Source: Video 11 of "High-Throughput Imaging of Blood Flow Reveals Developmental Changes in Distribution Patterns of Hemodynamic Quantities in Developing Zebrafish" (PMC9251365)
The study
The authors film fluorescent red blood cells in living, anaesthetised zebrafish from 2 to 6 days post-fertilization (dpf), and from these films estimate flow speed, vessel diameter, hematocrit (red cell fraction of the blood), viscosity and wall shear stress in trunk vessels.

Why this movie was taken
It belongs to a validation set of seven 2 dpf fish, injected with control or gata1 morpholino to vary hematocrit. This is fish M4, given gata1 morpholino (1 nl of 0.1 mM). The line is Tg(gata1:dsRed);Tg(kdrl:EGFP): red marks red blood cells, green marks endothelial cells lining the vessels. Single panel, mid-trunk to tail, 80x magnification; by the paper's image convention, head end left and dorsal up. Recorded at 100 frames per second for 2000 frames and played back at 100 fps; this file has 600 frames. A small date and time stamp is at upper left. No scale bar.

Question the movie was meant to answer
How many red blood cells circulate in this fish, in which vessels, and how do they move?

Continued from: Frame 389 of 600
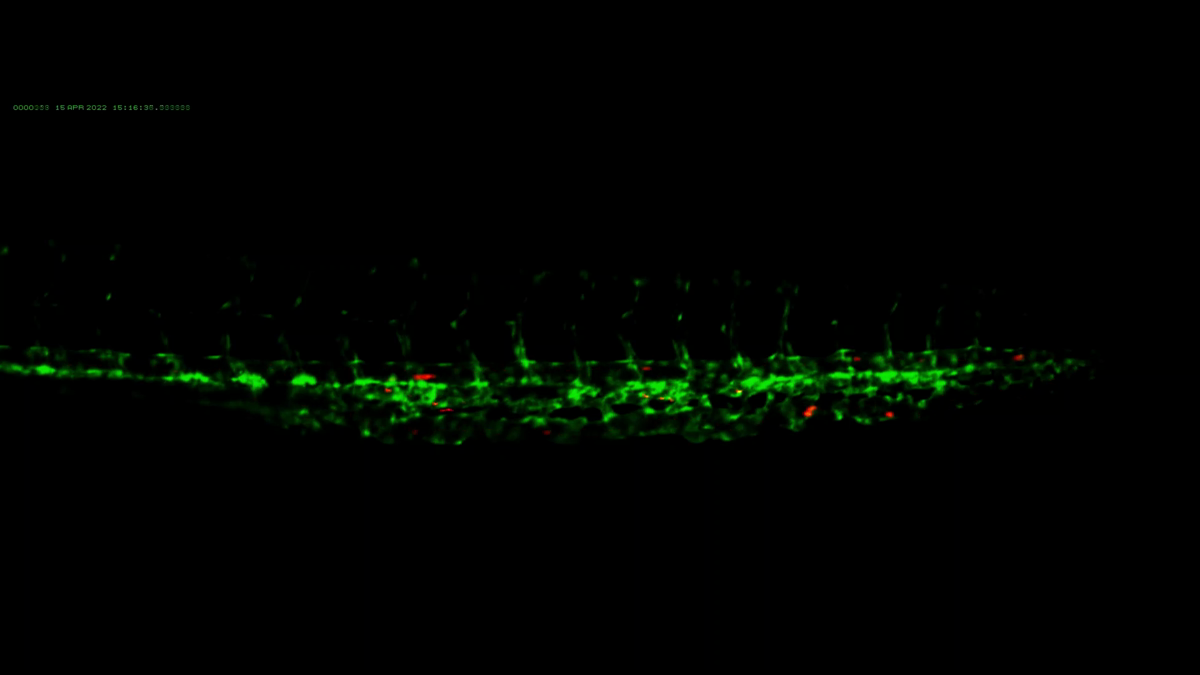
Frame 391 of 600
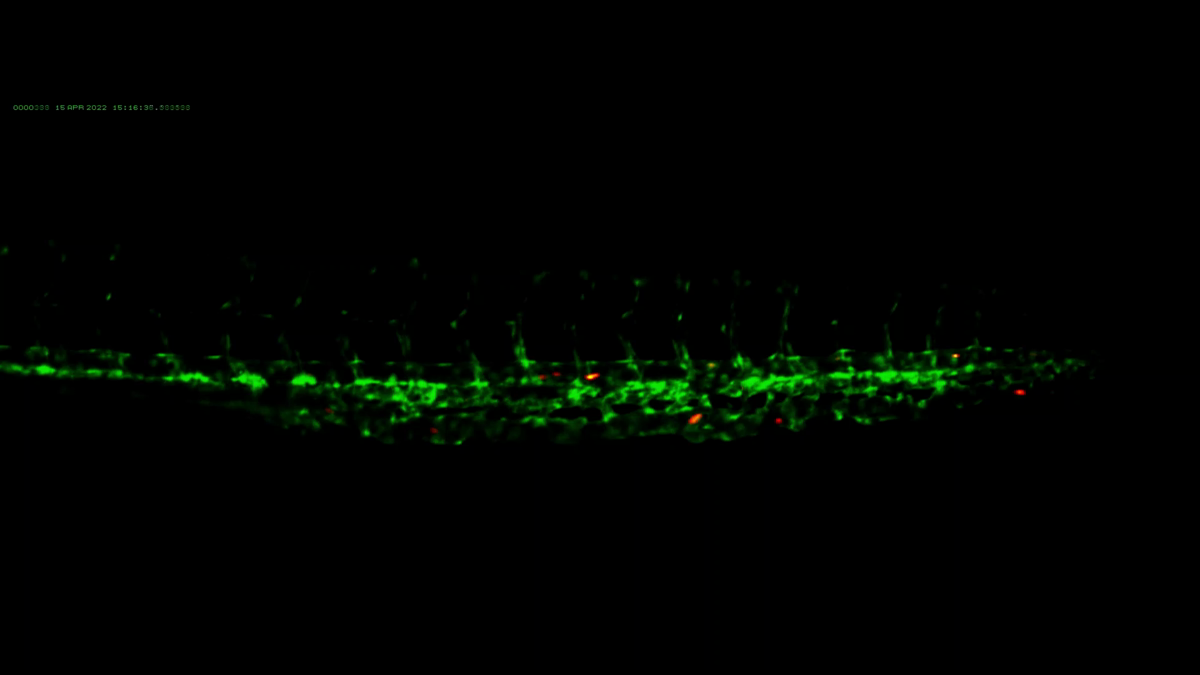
The heart is in a strong phase of its beat, and this short interval shows how much red cell speed depends on position in the loop. The bright mid-trunk aortic cell makes two long, nearly equal tailward steps with its companions close behind. A cell ahead of it, hugging the aortic roof, covers less than half that distance and slows, so the gap nearly halves. An aortic cell farther tailward outpaces the roof cell, so pulse timing alone does not explain the lag; wall drag probably does, as suggested earlier.

The distal turn is now nearly continuous: a dsRed cell runs down the caudal aorta, reaches the extreme tip, then lies ventrally and slightly headward.

In the ventral plexus, the touching pair and a cell farther headward both quicken on the second step, consistent with a delayed venous pulse. The trailing cell keeps pace, its gap hardly changing, so the spreading I proposed does not continue. Intersegmental vessels show no clear traffic.

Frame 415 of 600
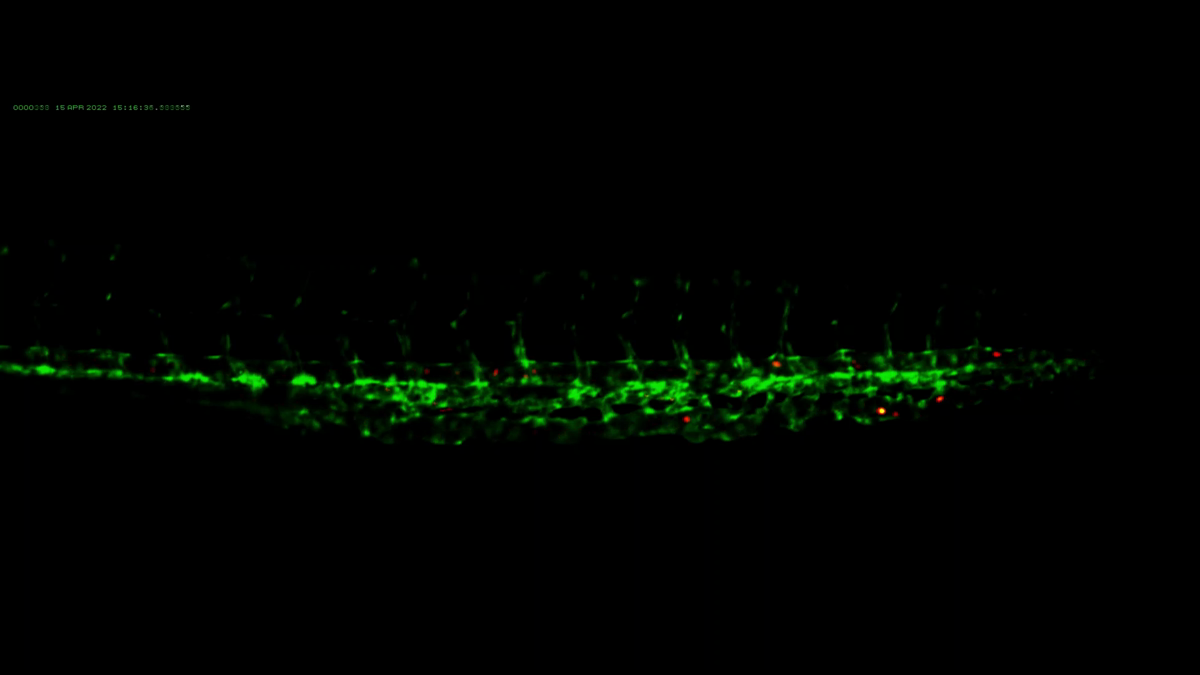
Flow strings the red cells out as it carries them around the loop. The touching plexus pair has come apart and the gap to the cell trailing it widens over the first two steps, so the spreading I withdrew last time does continue, probably because neighbouring streams or channels differ in speed.

A looser group then gathers in the distal aorta. Two of its leading cells dip at the tail turn, and next one bright cell lies at the tip with two ventral to it. Now three dsRed cells lie in the ventral plexus, heading headward, so most of the group probably crossed within two or three steps.

Over the last step the brightest plexus cell apparently covers about six times the distance of an aortic roof cell. That mismatch could combine delayed venous flow with wall drag, since flow past the roof cell may be faster. This cell passes an intersegmental entrance and stays in the aorta, and about a dozen cells remain visible.

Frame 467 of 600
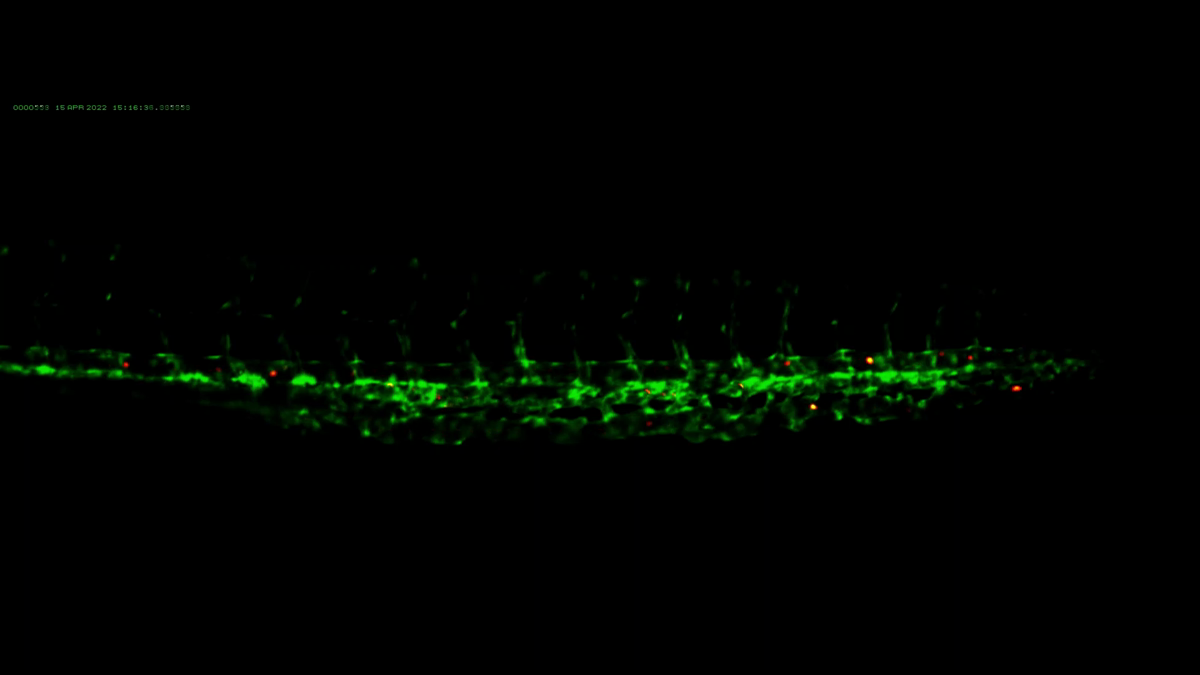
The loop clears one group of red cells from the tail and refills it with others, so supply to the plexus stays intermittent although flow continues. The three dsRed cells in the ventral plexus leave headward: a close pair soon lies well toward the trunk, with a fainter cell ahead. Meanwhile a bright cell from the trunk aorta runs through mid-tail to the extreme tip, and there it stops. It holds its place for more than one beat while dimmer cells pass around it, then a surge frees it and it now runs headward as the bright cell in the plexus. Its trip from trunk to plexus took between four and five beats, a good part of it spent waiting. The tip of the turn is thus probably a pocket of slow flow beside a faster channel, since the cell was released without any visible change in the vessel.

The bright distal aortic cell now sits slightly headward of one seen a view earlier, and is almost certainly a follower, not backflow.

The flickering specks over the main vein are the same fixed ones as before and do not show return through it. About a dozen cells remain, none clearly intersegmental.

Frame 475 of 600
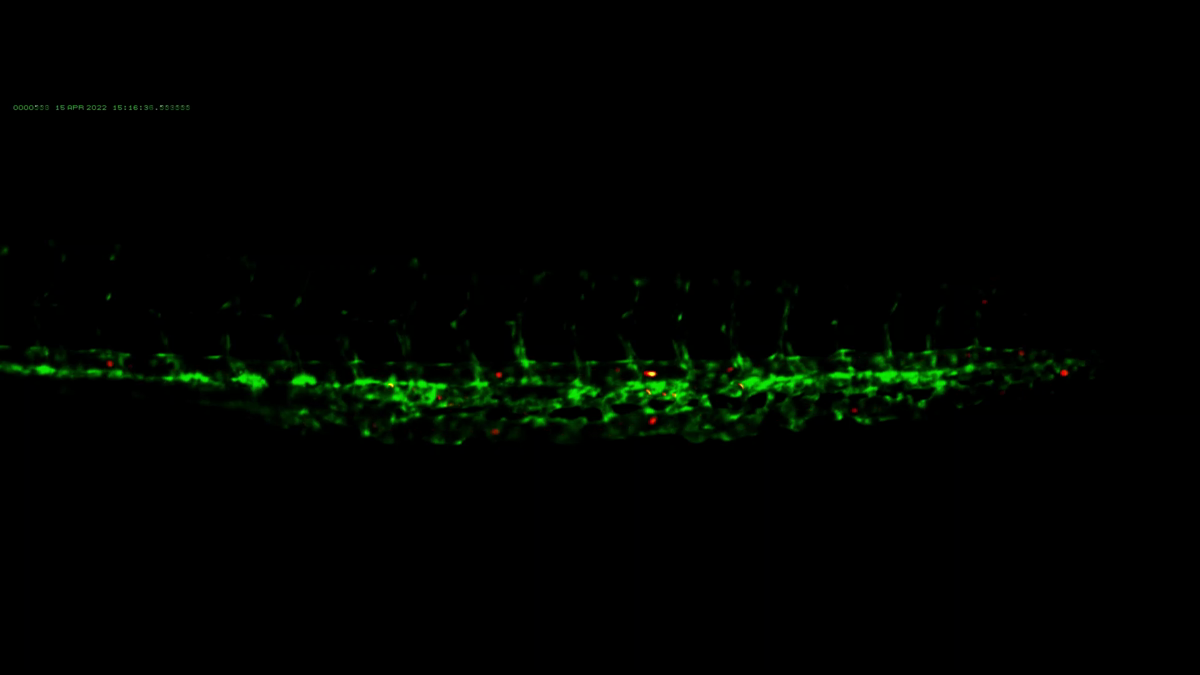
A red cell leaves the aorta and climbs an intersegmental vessel near the tail, the same one that carried a cell up from the aorta earlier. A faint dsRed cell hugs the aortic roof and falls behind a deeper cell just ahead. As the heartbeat surges it reaches the base of the vessel, then rises to mid-somite height and beyond, its steps shortening as the aorta slows. That vessel is therefore an arterial branch, open and pulsatile, and its direction of flow has not changed since the earlier passage. Branches draw from fluid near the wall, so roof cells are the likeliest to enter; the bright deeper cells pass the entrance and stay in the aorta.

The same surge carries a bright caudal cell past this entrance to the tail tip, where it turns ventrally. Both ventral plexus cells quicken during the surge, and in the last step they still outpace the mid-trunk aortic cell. The venous delay is thus short, while the longer fade fits damping. Hematocrit remains very low.

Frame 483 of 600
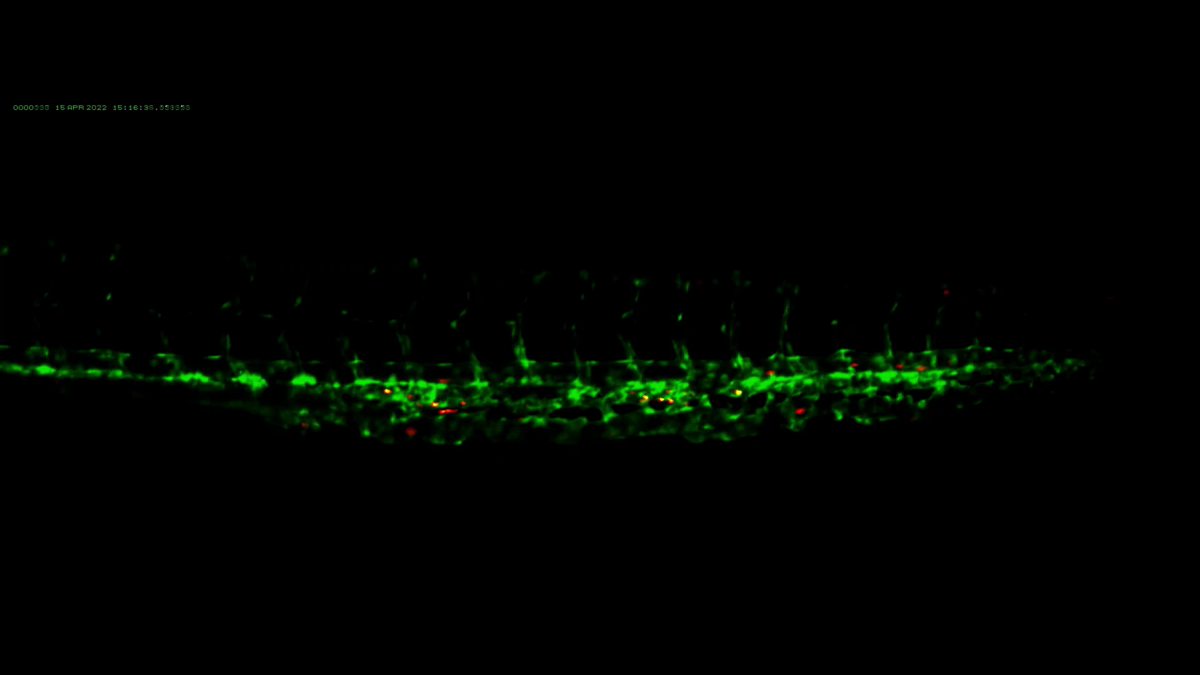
The heart passes from a slow phase into a new surge, and the climbing intersegmental red cell follows it. That dsRed cell almost stalls while aortic cells creep, then advances again as they leap tailward. Its path now bends headward with little further rise, so it has reached the dorsal longitudinal vessel and is taking the same headward crossing as the earlier cell at this site. The aortic pulse thus reaches this far, and the repeated course shows that the branch connects onward rather than ending blindly.

During the slow phase, ventral plexus cells cover about twice the distance of the bright mid-trunk aortic cell. In the surge the aortic cell overtakes them, though they quicken too, again showing a damped but pulsatile return. The cell from the tail tip turns and runs well headward ventrally, a follower rounds the tip behind it, and the tip is left empty.

The small spots over the main vein stay fixed and flicker through both phases, so they are not returning cells.

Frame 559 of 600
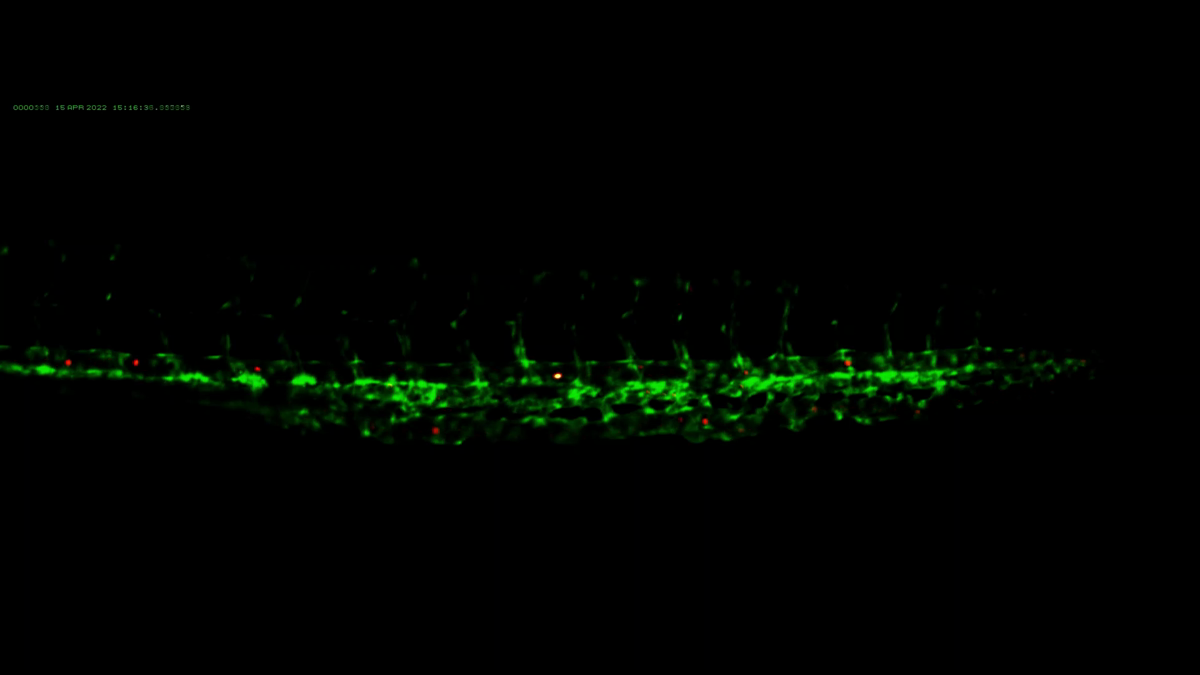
The intersegmental red cell completes its arch and drains into the vein. With the surge still running it finishes its headward crossing in the dorsal vessel, turns down the neighbouring intersegmental vessel, passes the aorta's level within about a beat, and then creeps headward in the dorsal part of the vein, much more slowly than cells in the ventral plexus. This site therefore keeps one arterial and one venous limb across separate passages. Later a fainter dsRed cell climbs another intersegmental vessel farther headward, reaches the dorsal level and starts down beside it.

The main loop continues on sparse supply, its trunk aorta nearly emptying and then refilling. A close pair of cells runs through the caudal aorta, and a cell next appears at the extreme tip, probably one of that pair. Meanwhile a cell just ventral to the tail end is succeeded by others farther headward in the ventral plexus, consistent with venous return. New cells then enter from the head end, so three now lie spaced along the anterior aorta, with a bright one in mid-trunk. Their compact outlines suggest a slow phase of the beat. About a dozen cells are circulating.

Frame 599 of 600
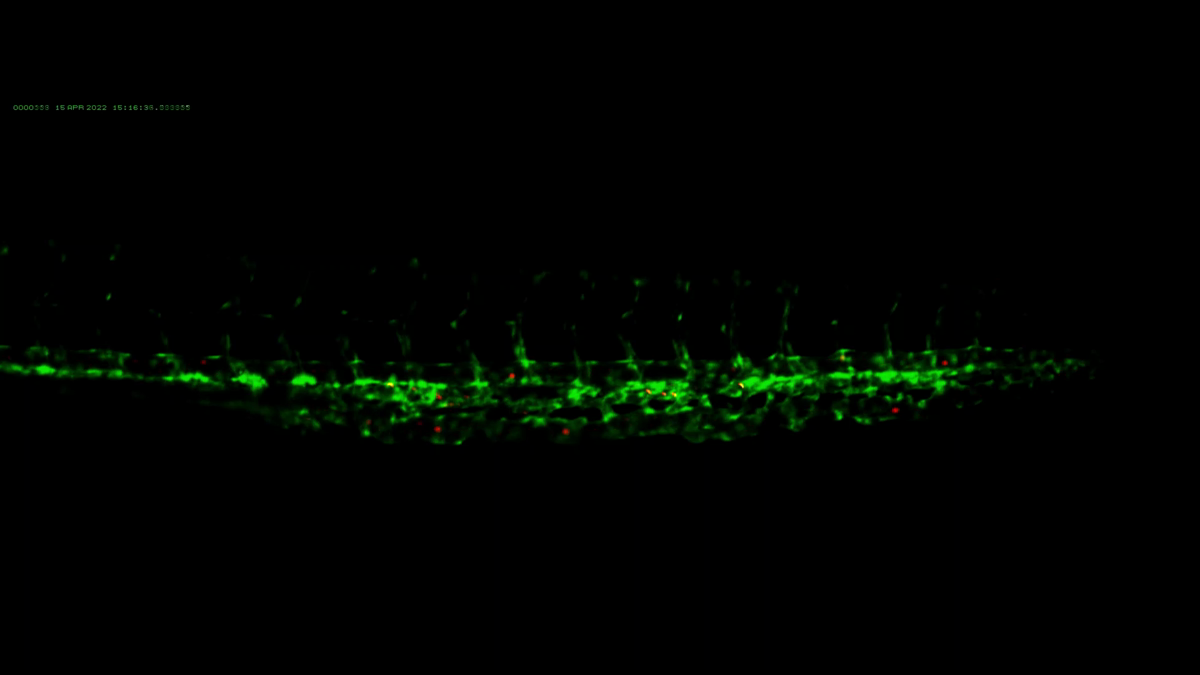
The heart keeps sweeping sparse red cells around the loop, and the aorta alternates between fast and slow phases while venous return stays steadier. The anterior aortic dsRed pair and the bright mid-trunk cell first leap tailward, all shift only slightly in the slow phase, then leap again. By mid-interval the pair lies almost touching in the distal aorta, its gap having closed from about one segment. The rear cell probably rides a faster, more central stream, so flow can gather cells as well as spread them.

A cell at the tail tip then lies ventrally and runs headward through the plexus, its steps varying less than those of the aortic cells. In the second slow phase, plexus cells cover nearly twice the aortic distance, again fitting damping.

Intersegmental traffic also continues, faintly. The dim cell at the dorsal level comes down to the aorta's level, and another climbs at the same site with a surge, pauses at the top through the slow phase, then a dim cell appears low in the descending vessel. These may lie on the far side of the body, which would explain their dimness.

About ten circulating cells remain visible, and circulation persists despite severe erythrocyte loss.

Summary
The heart drives tailward surges through the dorsal aorta. Blood turns ventrally near the tail tip and returns headward, almost entirely through the ventral channel of the caudal plexus. The kdrl:EGFP walls show no clear change, while a few dsRed red cells, presumably carried in plasma, reveal the flow. I use frame numbers because the blurred clock is unreliable.

Aortic cells alternated between near-stalls and leaps every 10.2 frames, presumably one heartbeat. If the file spans the whole 20-second recording, that is about three beats per second. Plexus cells followed the same rhythm about one frame later and more gently: they outpaced aortic cells in the slow phase and were outpaced in the surge. A whole-loop passage took about four to five beats (271–319). Most cells rounded the tail turn at once, but some paused at the extreme tip for about a beat or longer (84–92, 358–369, 448–461). Supply was irregular: the distal aorta stood empty at 179–197, then refilled, and groups bunched or spread.

Intersegmental traffic was rare but complete. Cells climbed from the aorta, crossed one segment dorsally and descended to the vein at 216–251, 238–258 and 471–494; two then crept headward along the dorsal vein. Fainter cells climbed and descended at one level at 208–228 and again at 546–584. Circulation persisted to 599.

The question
Largely answered. About a dozen red cells are visible at once (usually 7–17), excluding small fixed spots over the vein that flicker in unison and are probably an imaging artefact. The two control fish of the same series show nearly 200 separable cells in a similar view, so this fish has less than a tenth of the visible red cells; overlap makes the control figure a minimum, and dim cells may be missed here. This is not the fish's total: the heart, head and yolk are outside the view, and cells recirculate. The cells occupy the aorta, tail turn and ventral plexus, with occasional intersegmental arches at two sites, whereas in the controls red cells run through most intersegmental vessels. They move tailward, then headward, with the heartbeat. Anterior to the plexus the venous return cannot be followed. Absolute speed is not available without a scale bar.

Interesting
1. One cell that entered an intersegmental vessel had hugged the aortic roof while deeper cells passed by (466–471), and another sat at the roof just before entering (215). Branches may draw near-wall fluid, so plasma skimming could leave perfused vessels nearly cell-free. Low overall hematocrit alone could also explain the rarity, so confidence is low. Test: track many cells' radial positions at branches, with tracer beads showing plasma flow.

2. Plexus cells outpaced aortic cells through the slow phase, and their rhythm lagged by only about a tenth of a beat. This could reflect wall recoil, resistance and branching damping the pulse. I am confident of the pattern, less so of the cause. Test: measure both vessels against heartbeat phase with reliable timestamps, then alter wall stiffness or heart rate.

3. Some cells waited at the tail tip for about a beat or longer while others passed. The turn has more than one crossing channel, so a slow pocket beside a faster path is likely; brief adhesion is an alternative. Test: map flow there with tracer beads, and see whether beads wait too.

